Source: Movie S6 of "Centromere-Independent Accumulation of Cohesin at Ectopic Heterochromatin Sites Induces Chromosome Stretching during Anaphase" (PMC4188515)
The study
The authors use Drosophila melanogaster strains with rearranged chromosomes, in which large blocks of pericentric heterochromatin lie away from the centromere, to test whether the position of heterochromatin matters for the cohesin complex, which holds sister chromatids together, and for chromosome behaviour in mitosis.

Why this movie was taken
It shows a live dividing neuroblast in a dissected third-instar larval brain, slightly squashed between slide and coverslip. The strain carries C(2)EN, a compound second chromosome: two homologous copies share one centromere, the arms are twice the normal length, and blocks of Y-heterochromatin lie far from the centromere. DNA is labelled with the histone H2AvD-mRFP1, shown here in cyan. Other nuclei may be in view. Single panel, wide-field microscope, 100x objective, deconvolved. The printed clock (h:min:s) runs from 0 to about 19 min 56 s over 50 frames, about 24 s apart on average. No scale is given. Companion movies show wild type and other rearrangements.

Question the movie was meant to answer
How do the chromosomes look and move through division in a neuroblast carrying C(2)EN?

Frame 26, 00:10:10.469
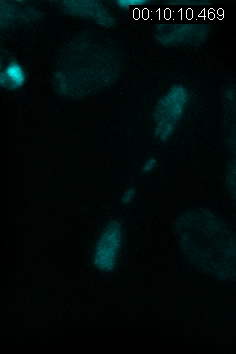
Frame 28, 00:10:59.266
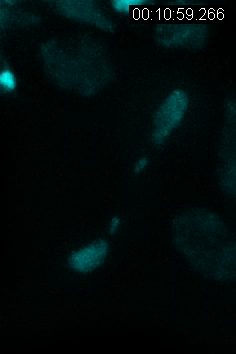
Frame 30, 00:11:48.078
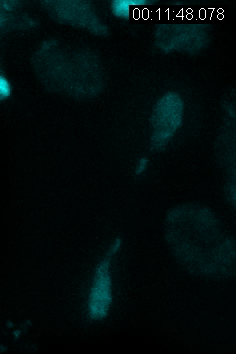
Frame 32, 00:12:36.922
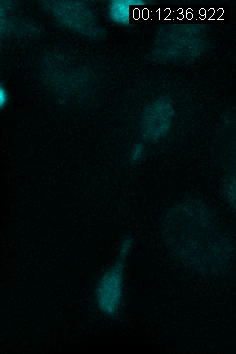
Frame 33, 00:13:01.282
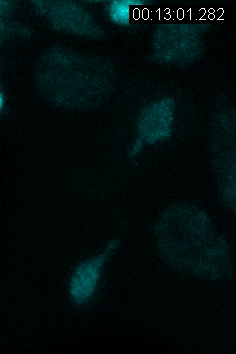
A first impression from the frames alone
One daughter chromosome set swings from side to side repeatedly, roughly every two minutes, while its sister and neighbours do not. Seen: this set lies far to one side at about 10:34, to the other at 10:59-11:23, back at 12:12, across again at 13:01, back at 13:50-14:14, and across at 15:03-15:52, with a weaker return at 16:16. That is about three cycles of four to five frames each (estimated by eye), seemingly damping in late telophase. The sister set and nearby nuclei mainly drift one way. The arm tip moves the same way but less, so the body pivots about a point nearer the equator. The notes treated these as separate swings. Inference: repetition suggests an oscillator rather than one relaxation, such as alternating pull on one spindle pole, alternating contraction or blebbing on the two sides of the smaller daughter's cortex, or a furrow gripping the tail as a hinge. Known: unstable cortical tension can make cells oscillate in shape during cytokinesis. The limits are one cell, slight squashing and about 24 s sampling.

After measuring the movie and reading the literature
One daughter chromosome set swings repeatedly after separation
In one dividing fly neural stem cell with an over-long chromosome, one of the two separated chromosome sets swung from side to side about three times in six minutes while its sister did not; the cause was not tested, but uneven contraction of that half of the cell's surface is the likeliest.

What could not be tested comes first. There is one C(2)EN division with labelled DNA and no marker for membrane, myosin or spindle, so neither the cause nor a link to the long chromosome can be settled.

What is seen is clear. After the chromatids part, the lower chromosome set, which becomes the smaller and denser nucleus, reverses sideways six times. Its successive swings are 24, 44, 42, 38, 33, 41 and 24 pixels, and then they stop. The sister's detrended movement is about one seventh as large and it makes no comparable reversal, so stage drift cannot produce the motion. The polar end travels farther than the body, and the body farther than the tip of the trailing arm. The hinge therefore lies towards the equator, as the first reader said.

Two parts of the first reading are weaker. The rightward extremes are about two minutes apart, but random surrogates match the rhythm in 3-7% of runs in the chosen window and in 12-41% over the longer record. Repeated reversal is shown; an oscillator is not. Damping is not steady either. Nor are neighbours wholly independent: the adjoining right nucleus makes small movements in phase with the swings (p = 0.007), while the left nucleus and the sister do not.

In three divisions of other genotypes, no such swing appears (0 of 3). The wild-type record ends at about +7.5 minutes. One might blame the trailing arm, but the sister also has one and stays steady, and in the In(3LR)264 division a long arm trails for some seven minutes without swinging. A trailing arm is not enough.

My preferred explanation, at about even odds, is uneven contraction or blebbing of the lower daughter's cortex. In the nearest paper that I opened, PMC5569077, neuroblasts with trailing chromatids have prolonged cortical myosin, pseudo-furrows and frequent blebs. The in-phase neighbour suggests that the half-cell moves, not only the spindle. Pressure on squashed tissue and rocking of one spindle pole remain open.

The source paper measures chromatid stretching and mentions elongation. Figure 5B seems to show this cell, at intervals too long to reveal the swings; Figures 4, 6, 7, S6 and S8 do not show them. What is left as new is the sideways swinging of one daughter set in one cell, a modest case of known cortical instability. The useful next step is several unsquashed C(2)EN and wild-type divisions with myosin, membrane and tubulin markers at 2-5 second intervals.

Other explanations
1. Squashing, poor health or pressure from surrounding tissue on this daughter: about 25%. For: slightly squashed preparation, in-phase right neighbour, only 1 cell. Against: the neighbour's detrended x motion is about one seventh as large and it has no x reversals above 3 px; S5, S7, S8 show no such swing.
2. Rocking of one spindle pole by alternating cortical pull: about 15%. For: rotation about a point near the equator. Against: it goes on into late telophase as the nucleus rounds; a spindle moving inside a still cell would not readily move the neighbour. Not excluded without tubulin.
3. Elastic recoil of the stretched arm alone: about 5%. It gives one relaxation, not six reversals.
4. Stage drift, refocusing, splicing or tracking error: under 5%. The sister track is smooth, and the set is isolated and visible by eye.
Separate from cause: irregular jolts that look rhythmic at 24 s sampling are at least as likely as a true oscillator.

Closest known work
PMC5569077 (passages opened; its movies not viewed) is nearest: Drosophila neuroblasts with trailing chromatids show prolonged cortical myosin, pseudo-furrows, elongation and frequent blebs, and myosin flashes when Pebble is kept in the cytoplasm. Left as new: repeated sideways swinging of one daughter chromosome set, in one cell.
PMC10238489 (passages opened): transient deformation of the presumptive ganglion mother cell as polar contractility rises; cites mammalian furrow displacement with shape instability. Normal chromosomes; no nuclear swinging in the passages read.
PMC3514789, recalled as the 2012 paper on elongation with long chromatid arms: not in the open collection, so not tested. Mammalian shape-oscillation papers were not found and are leads only.

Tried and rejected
Stage drift, by sister and neighbour tracks. Patch cross-correlation of neighbours gave noisy shifts, replaced by segmentation. First S7 track followed a wrong nucleus, redone. A neighbour correlation of 0.29 was spoiled by an identity swap at frame 45, recomputed. Cell outline at high gain: not visible. Significant period over the whole movie: not found. Steady damping: not found. Trailing arm as sufficient cause: contradicted by the sister and S8. S2 and S9 cannot test it.

